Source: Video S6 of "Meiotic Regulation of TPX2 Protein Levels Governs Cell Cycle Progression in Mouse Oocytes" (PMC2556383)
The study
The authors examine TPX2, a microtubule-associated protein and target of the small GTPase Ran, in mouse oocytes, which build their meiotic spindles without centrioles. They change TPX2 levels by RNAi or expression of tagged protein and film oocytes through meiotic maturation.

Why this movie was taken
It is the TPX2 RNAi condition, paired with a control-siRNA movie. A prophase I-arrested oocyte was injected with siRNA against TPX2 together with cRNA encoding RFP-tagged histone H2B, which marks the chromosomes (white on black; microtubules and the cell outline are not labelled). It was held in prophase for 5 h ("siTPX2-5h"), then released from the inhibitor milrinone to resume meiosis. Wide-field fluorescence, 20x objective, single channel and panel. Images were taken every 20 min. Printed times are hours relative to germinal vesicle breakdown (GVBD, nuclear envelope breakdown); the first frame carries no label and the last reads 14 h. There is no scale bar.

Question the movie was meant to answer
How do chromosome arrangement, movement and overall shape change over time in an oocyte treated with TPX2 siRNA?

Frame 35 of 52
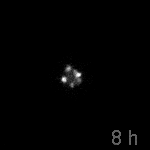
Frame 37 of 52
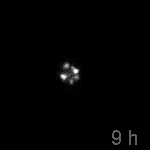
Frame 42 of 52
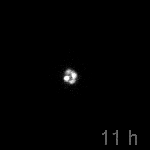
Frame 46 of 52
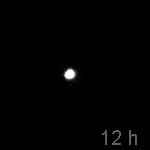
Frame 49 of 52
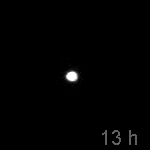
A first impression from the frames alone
Chromosomes held apart for about 10 h collapse into one body within two 20 min steps. The frames show an open ring at frame 41, a small touching ring at frame 42 and a filled round mass at frame 43, which never reopens. All groups take part at once and both dimensions shrink, so this is not one group moving or a simple tilt. A gradually weakening spindle would more readily give gradual gathering, so the speed suggests a threshold. One possibility is that a supporting microtubule scaffold fails. Another is that the chromosome surfaces become adhesive: in somatic mitotic exit, Ki-67 switches from keeping chromosomes apart to clustering them as CDK1 falls, so an attempted M-phase exit without segregation could look like this. Cell death is a third possibility. H2B-RFP alone cannot separate these.

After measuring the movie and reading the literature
Slowly gathering egg chromosomes finally snap together
In one mouse egg cell depleted of the spindle protein TPX2, chromosomes that had already drawn about halfway together over nine hours closed into one compact ball within about 40 to 60 minutes; the paper already reports and pictures this clump and links it to the shrinking spindle.

Mouse oocytes build their first meiotic spindle without centrioles. When TPX2 is removed, a spindle forms and then shrinks. This movie follows only the chromosomes of one such oocyte. The first reader saw them held apart for about ten hours and then suddenly fuse.

The cause could not be tested: no film in the paper shows microtubules, cyclin or viability in this oocyte, and no second movie shows the step. A second TPX2-depleted oocyte, printed in Fig 5D, gathers by about 6 h into a lobed mass and does not show it. The count is therefore one of two oocytes.

In this oocyte the step is real. Chromosome spread falls by 1.46 and then 0.71 pixels in consecutive 20-minute intervals, against a usual change of -0.10 with SD 0.135. It survives six ways of measuring, at 3.5 to 12.3 SD for the first step. Both axes shrink, all four resolved groups move inward, and blur cannot imitate it. Saturation exaggerates how solid the final ball looks.

The 'held apart' half is less accurate. About half of the contraction (47-55%) came before the step, in two slow phases separated by a pause at about 6-8 h.

The best explanation is the end of spindle failure. In the tubulin movie of another depleted oocyte, spindle signal falls from 480 to 245 by 10 h and 136 by 15 h. Fixed depleted oocytes have a tiny tuft of microtubules in one compact DNA mass. Against this, the tubulin decline has no jump near 11 h, and it proceeds through hours when these chromosomes paused. That nearly touching groups close quickly after a smooth loss is inference.

A Ki-67 switch during attempted exit from M-phase is disfavoured: mean cyclin B1 in ten depleted oocytes keeps rising, whereas the known switch follows CDK1 loss. The mean cannot exclude one deviant cell. Death also remains open, because the cell outline is invisible.

The authors already report the event: chromosomes progressively aggregated into a single clump as the spindle collapsed, and Fig 4B prints open groups at 10 h, a small ring at 11 h and a ball at 12 h. A later TPX2 study describes compaction and aggregation of chromosomes. What is left is a kinetic detail of one cell. Filming tubulin, chromosomes, cyclin B1 and viability together would settle it.

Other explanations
1. Attempted M-phase exit with a Ki-67-type adhesive switch: about 7%. FOR: CDK1 inhibition clusters somatic chromosomes with Ki-67 brush collapse. AGAINST: mean cyclin B1-GFP of 10 siTPX2-5h oocytes rises steadily to beyond 15 h (Fig 3B). Not excluded in this oocyte: cyclin was averaged over other cells, and about 39% of siTPX2-5h oocytes extrude polar bodies. Test needed (cyclin or CDK1 reporter in this cell): unavailable.

2. Death or pyknosis: about 18%. FOR: round, saturated, irreversible ball; the second siTPX2 oocyte stays lobed. AGAINST: inward movement began hours earlier and groups kept their angles in frame 42. Test needed (viability or cell outline): unavailable, background is clipped to zero.

3. Tilt, focus or clipping artefact: about 5%. AGAINST: both axes shrink, blur enlarges Rg, step survives all six measures. Clipping does exaggerate solidity.

4. Actin gathering as a contributor: compatible with the best explanation, not ranked. FOR: actin and microtubules cluster chromosomes in pig oocytes. AGAINST: the same paper says mouse oocytes do not form such a cluster; no actin data here.

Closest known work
Nearest: PMC2556383 (opened, the source): the same event, described as progressive aggregation into a clump. Left as new: only that the last part was fast, in one oocyte.
PMC9769001 (passages opened): TPX2 morpholino in mouse oocytes gives meiosis I arrest, little or no tubulin in 62%, and 'compaction and aggregation of chromosomes' in most oocytes; the passages read give no clumping kinetics.
PMC8102010 (passages opened): Aurora A knockout mouse oocytes arrest at metaphase I with monopolar or short bipolar spindles; the passages read report no sudden chromosome ball.
PMC10014578 (passages opened): actin and microtubules cluster chromosomes after nuclear breakdown in human and pig oocytes; other species and stage.
PMC8786303 (passages opened): Ki-67 separates chromosomes early and clusters them at mitotic exit; somatic cells, different cell-cycle state.
PMC6080919 (abstract in search only): actin in starfish oocyte chromosome capture.

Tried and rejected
Missing or duplicate frames: none found. Defocus making the ball: blur enlarges Rg. Step produced by choice of threshold: survives six choices, weakest 3.5 and 3.0 SD. Steady slow contraction, as I first read it: rejected, there is a near-flat stretch at frames 26-33. Viability from cytoplasmic haze: no power, outer background is effectively zero throughout. Total H2B through the step: clipped. S5 Rg as a control: unusable after frame 32 because the window includes polar body and cytoplasm; frames 27-29 jump in position and focus. Chromatin shadow in S4 tubulin: contrast only 1.01-1.03 in frames 29-30, too weak to date the clump. First crop missed the chromosomes and was redone.

